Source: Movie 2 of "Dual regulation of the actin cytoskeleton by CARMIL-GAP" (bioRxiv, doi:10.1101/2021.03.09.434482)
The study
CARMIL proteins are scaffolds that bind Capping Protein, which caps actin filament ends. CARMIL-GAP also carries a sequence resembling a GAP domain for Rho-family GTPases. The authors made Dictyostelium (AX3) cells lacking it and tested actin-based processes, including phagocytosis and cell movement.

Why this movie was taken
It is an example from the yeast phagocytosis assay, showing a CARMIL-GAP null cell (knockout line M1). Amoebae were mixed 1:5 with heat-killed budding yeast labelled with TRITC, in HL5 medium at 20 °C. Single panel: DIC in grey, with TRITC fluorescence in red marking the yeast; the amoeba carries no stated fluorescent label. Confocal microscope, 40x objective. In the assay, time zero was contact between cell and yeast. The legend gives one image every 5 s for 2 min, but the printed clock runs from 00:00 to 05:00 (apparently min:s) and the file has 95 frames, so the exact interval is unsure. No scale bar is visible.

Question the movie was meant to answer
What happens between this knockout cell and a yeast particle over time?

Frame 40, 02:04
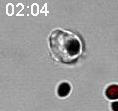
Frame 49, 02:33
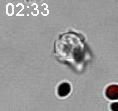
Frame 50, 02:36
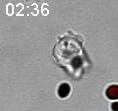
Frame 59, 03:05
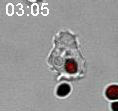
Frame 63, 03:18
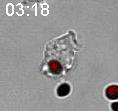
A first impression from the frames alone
New fronts often arise at the cortex next to the phagosome, so the yeast rides at the base of the leading protrusion. Seen: the yeast reaches the inner cortex at 02:04, and a spike appears there by 02:08, growing into the two-peaked front by 02:33. The 03:05 ruffle lies just ahead of the yeast. The projection at 03:40 emerges from the pocket holding the yeast, and this front wins while the one at the opposite end collapses by 04:06. Exceptions are clear: the front at 03:18–03:28 forms at the end away from the yeast, and the earlier protrusions at 01:29–01:42 are not obviously tied to it. Inference: a large phagosome pressed on the cortex could prime protrusion through residual signalling lipids or Rac, a local gap in myosin II, or simple mechanics. The causality may also run the other way, with flow into a new front carrying the yeast there. At 02:04 the yeast arrives before the spike, which favours the first order, but this is one clear case.

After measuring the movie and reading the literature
Swallowed yeast not shown to choose new fronts
In the one amoeba filmed after swallowing a yeast cell, about half of the new protrusions formed beside the yeast and the rest elsewhere, which is not clearly more than chance, and weak timing evidence suggests that the yeast tends to end up where a front has already formed.

An amoeba that swallows a yeast must crawl on with a load roughly half its own width. The first reader thought the load might choose the direction, because fronts seemed to grow where the yeast touched the cell edge. The decisive tests cannot be run here: there is one cell, no wild-type cell that keeps its yeast, no inert particle and no actin or signalling marker. Cause is therefore untested.

The positions are partly right. By eye about 4 of 7 fronts in the window lie beside the yeast, including a spike near 02:08 and a projection at 03:37-03:53, when 76% of new area was within 60 degrees of it. About 3 of 7 do not: a top cap and an upper-right lobe on the far side, and a lower-left advance ahead of the yeast. Between 02:40 and 03:15 only 9% of new area was near the yeast. Over the window, alignment at the same moment was 0.19 against 0.16 +/- 0.18 for shifted tracks (p=0.40), while a planted link of moderate strength was found (0.59, p=0.036). So 'often' is not above chance by this test, though a weak link could be missed.

The order is mildly against priming. A faint bulge is on that side of the rim before the yeast arrives (frames 34-36 and 38-39), although at a somewhat different angle. New edge matches where the yeast will be 6-10 frames later (0.42-0.48) but not where it was (0.10); the asymmetry has p about 0.01-0.04. Against this, frames 51-78 alone reach only p=0.09, yeast velocity and front growth peak together, and I chose the lag test after seeing the data. The last projection arose where the yeast already lay, and alignment in frames 69-78 (0.66) gives p=0.013 or 0.067 depending on block length.

Two confounders remain. The cell shifts in depth during the first event. A second, uneaten yeast below aligns with new edge better than the swallowed one (0.35 against 0.19), short of significance (p=0.06-0.07).

I favour cargo carried into fronts, at about even odds. The source paper counts retention and release and I found nothing on where fronts arise. In Dictyostelium the centrosome is already reported to reorient after a new pseudopod (PMC9179490), and pseudopods arise in many directions without any cargo (PMC2920832). All that is left as new is a possible phagosome example from one knockout cell; no role for the missing protein can be judged.

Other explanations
(1) Phagosome primes the adjacent cortex (reader). For: about 4 of 7 fronts by eye near the yeast; frames 69-78, 76% within 60 deg, alignment 0.66 (p=0.013 or 0.067). Against: overall same-time null; lag sign opposite to synthetic yeast-leads data; far-side fronts. About 0.1.
(2) The uneaten yeast below draws the lower fronts. For: gain in frames 39-78 aligns with it at 0.35 (p=0.06-0.07) and in 39-62 at 0.45 (p=0.08-0.10), against 0.17 for the swallowed yeast (p=0.30-0.35); 3 of 4 automatic events at two thresholds start within 60 deg of it; the cell reaches its excluded disc and it is nudged at frame 64. Against: not significant; the 02:08 spike points right, not at it; 0.22 over frames 21-92. About 0.2.
(3) Rolling or settling in z of a loosely attached cell. For: frames 40-50 yeast out of the TRITC plane, spike blurred; cell spreads and yeast brightens at frames 52-56. Against: frames 51-78 keep the lag sign, though only p=0.09. About 0.15.
Chance coincidence takes the remainder.

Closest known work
Nearest: PMC9179490 (opened, passages): in moving Dictyostelium a pseudopod in a new direction causes the centrosome to reorient; it cites an earlier study giving an average of 12 s and concluding that the centrosome does not set direction. Same: internal body follows front. Differs: organelle, not phagosome. What is left as new: only that a yeast phagosome may do the same, from one cell.
PMC2920832 (opened, passages): AX3 and mutants; de novo pseudopods in all directions, others by splitting at about 55 deg. Same: explains multi-directional fronts. Differs: no cargo.
PMC13117700 (opened, passages): macrophage membrane extension on needles sets transient polarity and migration direction. Same: phagocytosis-polarity coupling. Differs: ongoing engulfment, not a closed phagosome.
PMC3022777 (opened, passages): actin and signalling at Dictyostelium cups on budded yeast. Differs: no later front siting found in passages read.
PMC9270954 (opened): published source; nothing found on this.

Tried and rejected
Repeated or spliced frames: none found. Red channel as tracker: rejected, yeast leaves the confocal plane in frames 21-51; dark core used. Yeast-to-rim distance as contact: too noisy near blurred edges. Centre-choice bias: three centres, same sign. Edge-loss direction: no same-time relation in frames 39-78 (0.01). Automatic event counting: merges fronts, too few events to use (a check failed with an error). Movie 1 as control: yeast released.

